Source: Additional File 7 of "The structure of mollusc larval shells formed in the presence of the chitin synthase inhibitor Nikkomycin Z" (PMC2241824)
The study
The authors rear larvae of the marine mussel Mytilus galloprovincialis in seawater with or without NikkomycinZ, a drug that competitively inhibits chitin synthase, and examine the larvae and their shells by light and scanning electron microscopy to test the role of chitin synthesis in larval shell formation.

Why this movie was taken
It belongs to a series of control movies of larvae reared without NikkomycinZ at successive ages, used to document behaviour and shell development under the culture conditions and for comparison with treated larvae. It shows live larvae 8 days after fertilization (day of fertilization = day 0), reared at 18°C. Single view, colour video camera on an inverted microscope, 32× phase-type (Ph2) objective. No stain or fluorescent marker is described, so colours do not report a label. Larvae at this stage have a two-valved shell and a velum bearing cilia. Larvae are free to move. No scale bar, clock or frame interval is given; the exact culture volume is not stated.

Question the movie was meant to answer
How do untreated 8-day larvae behave, and what are the size and shape of their shells, compared with other ages?

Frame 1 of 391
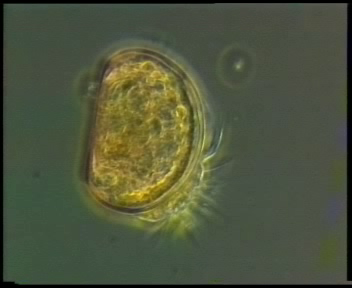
This untreated 8-day mussel larva is a D-shaped veliger, with its soft body enclosed by two valves joined along a straight hinge. The gap between the valves opens along the curved ventral edge, where the ciliated velum is now pushed out, so the larva is in its active, open posture rather than clamped shut. In bivalve veligers generally, the velum's long compound cilia drive swimming and sweep algae toward the mouth, while retractor muscles pull it in and adductor muscle closes the valves. The velum's position suggests that the end of the body bearing it is anterior. Its cilia fan outward, and some are grouped into thick, curved bundles, probably compound cilia caught at different beat phases, though one frame cannot show beating.

The mantle epithelium lines the valves and builds shell at their margin, secreting an organic matrix, in which chitin is thought to guide form and mineral deposition. Nikkomycin Z blocks chitin synthase, so this larva provides the normal reference. Its outline is smooth, with a straight hinge and an evenly rounded margin; the fine lines parallel to that margin could be growth increments or the edges of the two overlapping valves. Granular tissue fills much of the shell, probably including digestive gland and stored reserves.

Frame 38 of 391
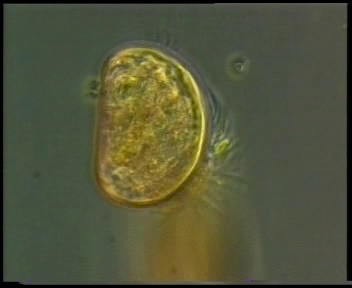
The larva keeps its velum extended and its cilia working while hardly moving. The large ciliary bundles change shape and angle from moment to moment, which supports active beating, although the beat rate cannot be measured here. Something probably offsets their thrust, such as contact with the dish floor. Other larvae swim past out of focus, one with its velum showing, so free swimming is also normal at this age.

A small, rounded, greenish body appears at the velar edge and moves step by step along it toward mid-ventral, ending among the cilia. It is probably an algal cell: bivalve veligers collect food between opposed ciliary bands and carry it along a groove to the mouth, which lies behind the velum. Ingestion is not seen, and a velar fold coming into focus remains possible.

Short cilia at the opposite end may be the post-anal tuft. The parallel marginal lines give way to one bright rim as focus shifts, so they are not secure evidence of growth increments.

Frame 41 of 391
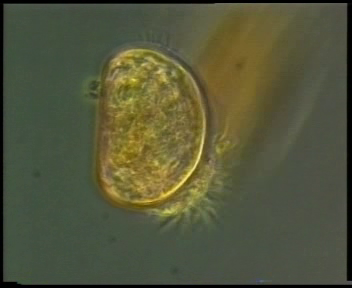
The resident larva goes on beating its cilia with the velum out while a second larva swims past in another focal plane. The swimmer crosses the resident's ventral side from the velar end to beyond the opposite end within about three frames, on a curving course, so 8-day larvae can swim fast under these control conditions. The resident neither withdraws its velum nor closes its valves, and its shell stays in place. Bivalve veligers can retract the velum when disturbed; here the wake was probably too weak to trigger that, or contact never occurred.

The ciliary fan along the anterior-ventral edge shows more clearly at the end, mostly because the swimmer no longer covers it, so this is not evidence of further extension.

The rounded body at the rear of the velum stays put as curved cilia bend around it. Because it travelled there along the velar edge as a compact sphere, it is more likely a particle now held beside the mouth region than larval tissue or a ciliary tuft. Whether it is being handled for swallowing or for rejection is not visible.

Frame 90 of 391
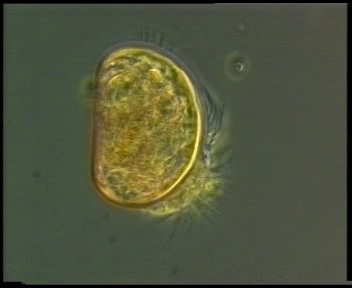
The larva appears to reject the particle it was holding and then to recapture it. The rounded body stays among the curved cilia at mid-ventral until about frame 55, then moves back along the velar edge toward the anterior end. By frame 61 it is a free sphere just outside the anterior-ventral cilia, so it is a separate particle and not larval tissue. Within about four frames the cilia draw it back, and a bright spot then sits at the velar edge for the rest of the interval; this is probably the same particle. In other words, the larva probably carried it to the mouth region, did not take it in, sent it out again and caught it once more. Its nature is unknown: an algal cell or clump is likely, and rejection could reflect its size or clumping.

Long, slender cilia stand out along the mid-ventral margin behind the velum, curving toward the posterior end and changing shape between frames. They lie where the particle was held, so they probably belong to the mouth region or the area behind it, where particles are handled, though their base is hidden.

The velum stays out and the larva does not swim off, and passing blurred swimmers provoke no retraction. Another particle, off the posterior-ventral side, barely moves, so it is probably stuck to the dish or beyond the ciliary current. Globules and curved structures appearing inside the shell reflect refocusing, not growth.

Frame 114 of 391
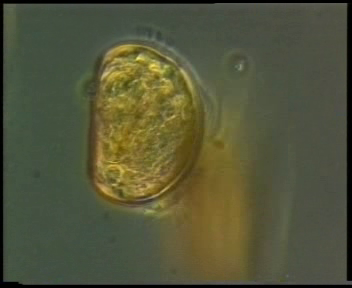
The larva's velum carries the particle toward the mouth region again. The bright spot on the velum, probably the one thrown out and recaptured before, travels stepwise along the velar edge to mid-ventral between about frames 95 and 106 and slows near the long curved cilia, where it was held earlier. A repeat of the same route strengthens the case for transport by the velar cilia, probably along the food groove. On arrival it is a sharply bordered sphere standing outside the tissue, so a velar fold is unlikely. It is still there, as a small dark body, when a swimmer covers this region, and neither swallowing nor rejection is visible.

Two more larvae swim close by. The resident keeps its velum out after the first; the second hides most of the velum, though a strip still protrudes anteriorly and the shell stays put.

The ring inside the anterior end sharpens with refocusing. It could be the anterior adductor muscle seen end-on or a reserve globule.

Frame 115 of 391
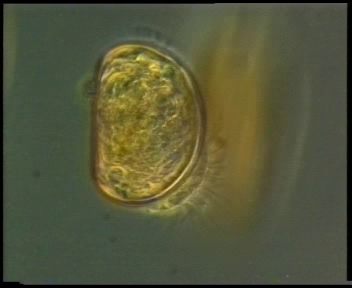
The resident larva has kept its velum out while the second swimmer passes. As that swimmer clears the anterior-ventral side, the resident's velum reappears as a continuous strip of granular tissue beyond the shell margin, fringed by fanned, curved cilia. The apparent shrinkage of the velum was therefore masking, not withdrawal. The shell has not shifted, so the pass probably brought too little contact or shear to trigger the retractor muscles.

The swimmer's smeared body advances toward the resident's posterior end by roughly half a shell length in one frame, showing how much thrust a freely swimming 8-day larva's velum can produce. The resident's cilia make no such headway, consistent with it being held against the dish.

The small dark body at mid-ventral now has a larger, rounded outline in the same place, its contrast altered by the swimmer behind it. It is probably the same particle, still held near the mouth region; feeding remains unproven.

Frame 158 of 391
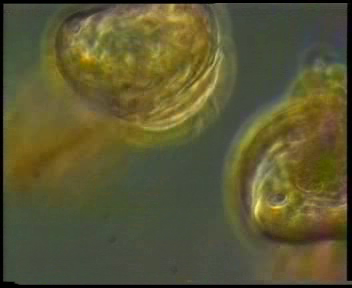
The resident larva probably rejects the particle a second time. Once the swimmer has gone, the particle stands out as a compact sphere beside the long curved cilia and stays there until about frame 126. It then moves back along the velar edge toward the anterior end and, by frame 133, has been thrown clear of the cilia. It is lost from view within two more frames, and no clear return is seen before the view changes. The same reversal happened the first time the particle was held, so the larva brings it to the mouth region, keeps it there and sends it out without visibly swallowing it. Unsuitable size or clumping would explain this; so would a full gut, but neither can be judged. Through it all the velum stays out and its cilia keep working.

The view then changes abruptly to other larvae, most likely by a cut, so the resident's absence is not evidence of swimming off. One newcomer pushes a lobe of granular tissue, probably velum, beyond the ventral margin opposite its hinge. The rounded mass inside its shell is probably stomach and digestive gland. Another lies tilted, so its nested marginal lines could be valve edges or growth increments, and its outline is no fair measure of shell shape.

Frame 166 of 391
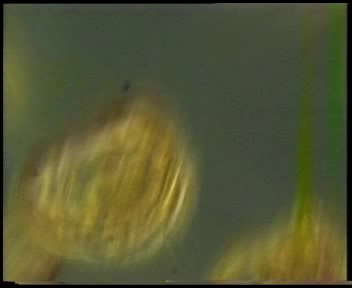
The newcomers show the same mix of behaviours as before: two larvae hold station with their ciliated tissue out while a third swims. Early on, the blurred third larva shifts and turns beside the tilted one, darkening part of its ventral side as it overlaps it in another plane, and then draws away. Its neighbours stay put, so this movement is its own, driven presumably by velar cilia. The larva with the projecting lobe keeps it extended while the fringe at its tip changes shape, consistent with beating; fine cilia also fringe the tilted larva's margin.

The later rapid slide is not swimming. All the larvae streak the same way together while dark specks stay fixed in the view, so the stage moved and those specks lie in the optics. The ringed particle that lay off the first resident's posterior-ventral side is not among them; it went when the view changed, so it was in the dish, beyond the pull of the cilia or stuck down. No velar withdrawal or valve closure can be judged through the blur.

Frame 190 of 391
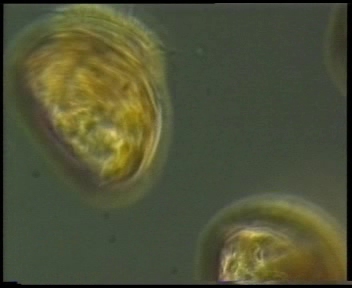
The larva with its straight hinge in profile pushes out its velum and goes from turning in place to swimming. Once the stage move ends, little tissue shows beyond its ventral margin; then a pale strip and a growing ciliary fringe emerge at the anterior-ventral edge. Part of that gain could come from focus and tilt. The larva swings its hinge round steadily and then advances with the velum leading, while a body at the edge of view hardly moves, so this motion is its own. Probably relaxed retractors and internal fluid pressure extend the velum, and uneven ciliary thrust turns the animal.

Another larva swims past velum first, then turns and leaves. Its pass triggers no visible withdrawal in its neighbour.

Before it rolls, the turning larva shows the D-shape well, though its posterior end is slightly cropped. The later narrowing reflects tilt. The paired ventral lines are probably the two valve edges, although a growth line or mantle edge remains possible.

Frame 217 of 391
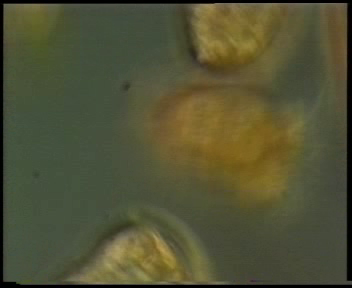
The larva that began swimming in the last note carries on turning and leaves velum first, its hinge side swinging round as its posterior end trails out of view. Other out-of-focus larvae cross the area; one advances with a broad ciliary fringe leading, so several 8-day controls are now swimming freely, presumably driven by velar cilia.

As the first larva departs, a small greenish oval lies just off its posterior end and then separates from it. It could be an algal cell outside the velum's capture zone, or a faecal pellet, since the anus opens posteriorly; release is not seen. Its shape does show that compact, food-like particles are suspended here, which modestly supports the earlier feeding interpretation.

The larva and oval later streak in the same direction, probably from stage movement. Subsequent streaks diverge, so some motion must be independent, through swimming or water flow. At the end, a blurred larva still has its cilia fanned out, but the cropped or tilted neighbours allow no reliable measure of shell shape.

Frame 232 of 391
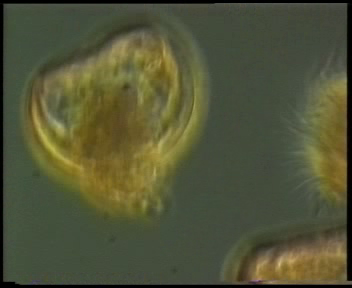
The controls still split between swimming and holding station. One blurred larva swims off, then another enters velum first, its ciliary fringe spread around the leading end. It covers much of a shell length while its neighbours barely move, so this is its own travel, presumably driven by velar cilia. Its spindle outline reflects an edge-on view of the paired valves, not a narrow shell. A compact oval particle appears briefly after the first swimmer leaves; it could be drifting in the wake, but nothing shows its capture.

A stage move then brings the stationary larva into full view, with a broad granular lobe projecting well beyond the ventral margin and a small rounded bleb at its tip. The lobe is probably extended velum, so the retractors are probably relaxed, but it lacks the wide ciliary fan of the other open larvae; folded velum or abnormally protruding tissue is possible. Its hinge line looks slightly dipped, which tilt could produce, so I would not call it a shell defect. The dark speck over its body stayed fixed during the stage move, so it is not an eyespot. Another larva nearby displays a dense ciliary fringe.

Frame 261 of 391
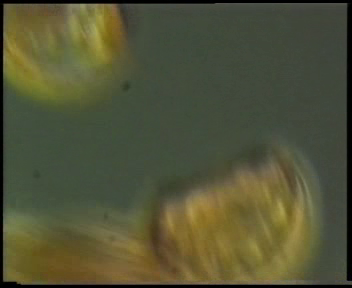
The larva that looked stationary is pivoting, and a passing swimmer probably sets it turning. The densely ciliated larva swims past velum first between the resident's ventral side and a neighbour whose hinge shows at the edge of view. The resident barely turns until the swimmer arrives, then rotates fastest, about 4° per frame, while it is alongside, and more slowly afterwards. The neighbour rocks the opposite way over the same pass. Two larvae counter-rotating on either side of a swimmer fits drag, contact or ciliary current from that swimmer better than a stage movement. At this small scale a larva hardly coasts, so the slower turning that follows needs a continuing push, perhaps its own cilia. In all, its hinge swings through nearly a quarter turn.

A second blurred body then briefly covers much of the resident. The granular lobe, probably velum, is still out afterwards; neither pass causes visible withdrawal.

The brown granular mass, probably stomach and digestive gland, turns with the body. So does a bright, ring-like structure near the end farther from the lobe, which makes it part of the larva, perhaps gut or a reserve globule. The hinge dip persists through turning and sharper focus, so it may be real contour, though tilt is not excluded.

The final shared streaking is stage movement.

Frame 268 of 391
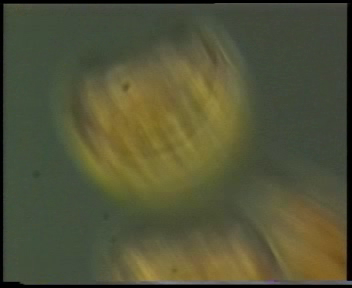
This control larva, whose hinge was rocking at the edge of view before, appears to hold its velum inside the shell, unlike the extended larvae described so far. When stage movement nearly stops, its whole D-shaped outline comes into focus: no lobe or ciliary fringe projects past the rounded ventral margin, and its granular tissue ends just inside a pale marginal rim. Retractor muscles have probably drawn the velum in, with the adductor closing the valves, although withdrawal itself is not seen and slender cilia could lie out of focus. The trigger is unknown; spontaneous closure and disturbance are both possible.

Its nearly straight hinge and smooth, even curve give one of the better views of control shell shape, but absolute size needs a scale. The nested lines at one end and along the ventral margin remain either valve edges or growth increments.

Beside it, an elongated, blurred larva moves rapidly away while this one barely shifts, so the former is swimming. The later shared streaking, which brings in another hinged larva, is mainly stage movement.

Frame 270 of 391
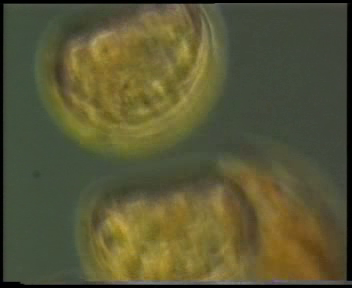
The first hinged larva probably still has its velum withdrawn. As the stage move ends and its outline sharpens, no lobe or ciliary fringe crosses the visible ventral margin. Its granular tissue ends inside a pale outer rim crossed by fine curved lines. The rim could be shell beyond the drawn-in tissue, but out-of-focus valve flanks or a phase halo would look similar.

All three larvae shift in much the same direction while the specks in the optics stay fixed, so none shows clear swimming here. The second larva presents a nearly straight hinge and an oval structure near one end, possibly an adductor muscle seen end-on, gut or a reserve globule. Its ventral side is cropped, so velum posture cannot be judged. The third, partly overlapping it, is too blurred to reveal its orientation or ciliary activity.

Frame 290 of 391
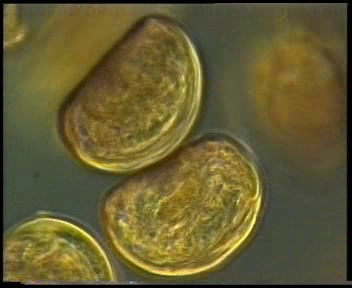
The first larva, its velum still apparently withdrawn, is probably turned by swimming neighbours. A blurred swimmer first passes in another plane across the second larva and then the first, darkening each in turn, and comes out on the first one's hinge side. The second larva begins to tilt as it is crossed. The first pivots just after the swimmer clears it, by roughly a quarter of a right angle or more, and shifts until its ventral margin meets the second larva's hinge side, while the third larva nearby hardly moves, so the stage is not responsible. No cilia cross the first larva's own margin, but another larva has by then arrived on its hinge side with a fan of cilia directed at it. Wake, contact or that ciliary current would explain the pivot; hidden cilia of its own cannot be excluded. The second larva also shows no velum, so it is probably closed too.

Sharper focus reduces the first larva's broad pale rim to a narrow, banded shell margin, so that rim was mostly defocus and halo, not shell beyond withdrawn tissue. These are good control shell views: one straight hinge, one slightly dipped. The second's central brown mass is probably stomach and digestive gland.

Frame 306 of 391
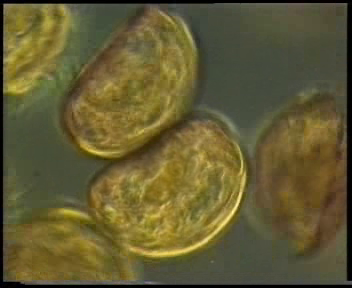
The closed pair is still being moved passively, probably by its swimming neighbours. The first swimmer leaves early. Another larva then advances toward the first larva's hinge side with long cilia fanned into the gap, and the touching pair shifts a short way together, away from the larva on its far side. The larva near the second one's ventral edge moves the other way and begins to overlap it, so stage movement alone cannot explain this. Ciliary currents or contact would; hidden cilia on the pair remain possible. Neither shows a velum, suggesting that such jostling has not prompted reopening.

The far-side larva comes further into view and rolls: its broad pale rim is lost and a dark, fairly straight edge, probably the hinge, appears along its outer side. Its own ciliary thrust is the likely cause; the short fringe at one end may be cilia. It remains broad, so this is a partial roll.

The first larva's nested ventral lines fade as it tilts and focus changes, weakening the growth-increment reading. The second's brown central mass keeps its place, consistent with stomach and digestive gland.

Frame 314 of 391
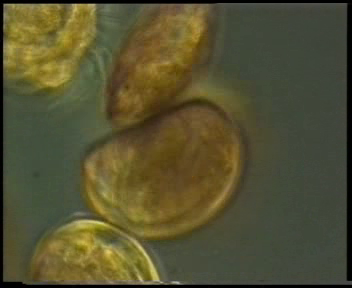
The first of the closed larvae is rolled onto its edge while its partner scarcely moves. Its broad D-shape narrows step by step to a spindle and it shifts a little along the partner's hinge, as the swimmer on its hinge side drives long, bent cilia into the gap, some appearing to reach the shell. This strengthens the case for passive turning by contact or ciliary current, though hidden cilia of its own remain possible. No velum shows even edge-on, and its narrow outline reflects tilt of the paired valves, not a change in shell shape.

The far-side larva swims across the second one in another plane, presumably by velar thrust. Its blurred body darkens the second larva from the ventral side and covers most of it by the end. The lost internal detail is therefore overlap plus defocus, not a tissue response. The second larva's margin stays smooth with no velum emerging, so it probably remains closed, and its hinge dip persists.

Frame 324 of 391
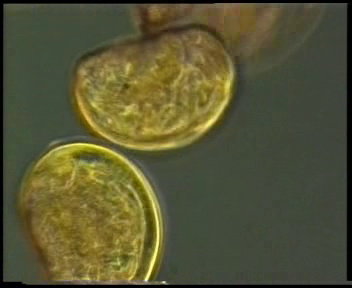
The second and third larvae stay closed while swimmers pass in another plane. The swimmer that was covering the second larva shifts away across it toward its near end, and the larva's granular tissue and smooth margin become clear again, confirming that the darkening was overlap. Another blurred larva then arrives from the ventral side, runs along the opposite end and reaches the hinge side within about eight frames. It outpaces the shared stage movement, so it is probably swimming on velar thrust.

The edge-on first larva pivots further and is mostly carried out of view, but its tip stays against the second's hinge. The second tilts by several degrees and its gap from the third opens slightly, probably from contact or water flow.

The third larva, now more fully in view, shows no velum along its visible margin. Its tissue ends well inside a sharply focused shell edge, which fits withdrawn tissue better than the first larva's blurred rim did, although a sloping valve could look similar. The dark speck over the second larva stays fixed as the larva moves, so it is not an eyespot.

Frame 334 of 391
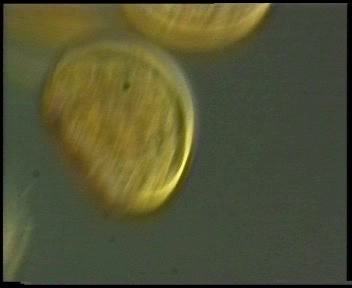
The second and third larvae remain closed, and the third has probably kept its velum withdrawn throughout. Until the view moves, its tissue stays well inside the sharp shell margin, with no lobe or cilia crossing the visible edge. That steady posture fits sustained retraction rather than a brief flinch, although a sloping valve could still explain part of the gap.

The second larva slides slightly along the third's margin while the third hardly moves. The tip of the edge-on first larva, still against its hinge, shifts with it. Contact or flow could drive the pair. The blurred swimmer behind them withdraws over the same few frames, presumably on velar thrust.

Both larvae then streak equally in one direction as the stage moves; the pale crescents outside their margins are motion ghosts, not emerging velum. The third's hinge side comes into view, fairly straight and completing a D-shaped outline, but too smeared to measure. Fine streaks at the edge of view may be another larva's cilia or motion blur.

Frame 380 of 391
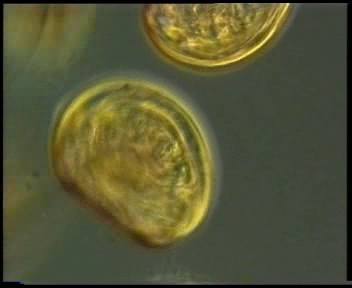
The third larva stays closed while at least three swimmers pass, keeping its velum withdrawn. The first crosses its whole body in another plane and leaves past the ventral side within about seven frames; a second runs down along its ventral side; a third crosses its ventral half and leaves past the hinge. All are presumably driven by velar cilia, yet no lobe or cilia cross the resident's margin. The tissue edge stays inside the shell rim through several focal planes, appearing as a curved band parallel to it, which strengthens the case for retraction over a sloping valve. The band may be mantle edge or folded velum.

A pale strand at one end of the tissue persists through refocusing and could be a retractor or the edge of an adductor muscle. Clear pockets near the other end change shape, but focus changes too, so internal movement is unproven.

Both larvae drift together, but their gap widens late, probably through flow or contact. The third offers a good control D-shape, about 1.3 times as long as high, with a nearly straight hinge. Its single bright rim splits into nested lines with focus, favouring valve edges or slope over growth increments.

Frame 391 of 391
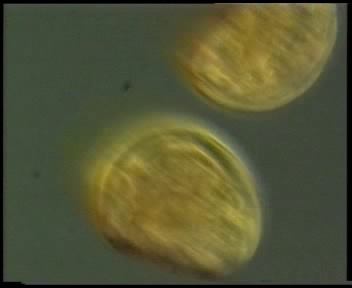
The third larva stays closed to the end but is turned by roughly 10–15°, probably by a passing swimmer. Its hinge swings toward a shallower angle while the blurred larva leaves past its anterior or posterior end, then holds almost still once that larva is gone. The second larva hardly shifts, so this is not stage motion; ciliary current or contact would explain it better than the closed larva's own hidden cilia.

With focus steady, the retracted tissue, its curved edge and the branching strand at one end keep their shape, consistent with sustained muscle tone in a retractor or adductor. The clear pockets also hold still, so their earlier changes were probably focus. A small pale bulge outside one end does not grow and is probably valve edge or halo, though protruding tissue is possible.

The complete D-shape is a good control view, but size still needs a scale. The dark mark on the ventral margin is optical, not a shell notch: it stays behind when the final stage move streaks both larvae.

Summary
Each 8-day control larva pairs a two-valved shell with a retractable ciliated velum, which can drive swimming and feeding. Retractor and adductor muscles presumably set its posture. No clock is given, so times are frame numbers.

From frame 1 to 156, one larva kept its velum out and its cilia working but stayed in place, even as swimmers passed (38–115). Its velum carried a particle to mid-ventral, near the mouth, held it and sent it back into the water (about 21–63); it then drew in what is probably the same particle, repeated the sequence and threw it clear (64–134). Swallowing was never seen. After a cut, other larvae swam velum first, turned or pivoted (158–261); one apparently extended its velum before swimming (166–190).

From about 264, several larvae showed no velum and were probably closed. Neighbours' wakes, cilia or contact probably moved and rolled them (275–314). One appeared to keep its tissue withdrawn from about 324 to 391. The view moved between larvae, so these are different individuals, not one population changing from open to closed. Shell growth was not observed.

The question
The movie answers this partly. It answers behaviour best: untreated larvae hold station with the velum out (1–156), swim or pivot (41, 115, 190, 261), or stay apparently closed (264–391). The proportions and triggers remain unknown.

Shell shape is fairly clear: a smooth D with a mostly straight hinge and rounded ventral margin, best seen at 1, 115, 290 and 380. The best flat-lying shell is about 1.3 times as long as high (346–385). The first larva looks longer, but its proportions depend on tilt and on the video's true proportions. Some hinges look dipped (232, 306), and narrow outlines come from tilt.

Absolute size cannot be measured without a scale. Beside the 2-day control movie, taken with the same nominal objective, the few shells that could be outlined here are roughly a tenth longer. Tilt and focus make that a rough figure, and no reliable comparison with day 5 was possible.

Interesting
1. Open larvae tolerated close swimmers without visible withdrawal (41, 115, 261), while jostled larvae stayed closed (290–391). Posture may be a lasting state rather than a reflex to each disturbance. Confidence is moderate, because when and why closure began was unseen. Test by tracking isolated and crowded larvae while applying calibrated flow or touch.

2. One larva twice carried a particle to the mouth region, held it there and sent it out again (31–63, 104–134). This looks like capture followed by rejection, and once by recapture. Confidence is good for the transport and release, moderate that it was the same particle, and low for the reason. Test with algae and inert beads of graded size, high-speed video and gut fluorescence.

3. Some controls had a dipped hinge, in one persisting through turning and refocusing (232–261, 306–324). Dipped hinges also appear in the 2-day control movie. The dip could be natural variation, a retained early outline or a background shell abnormality, which would matter when scoring drug effects. Confidence is low because tilt remains possible. Test by measuring hinge profiles of many oriented control and treated shells by scanning electron microscopy.

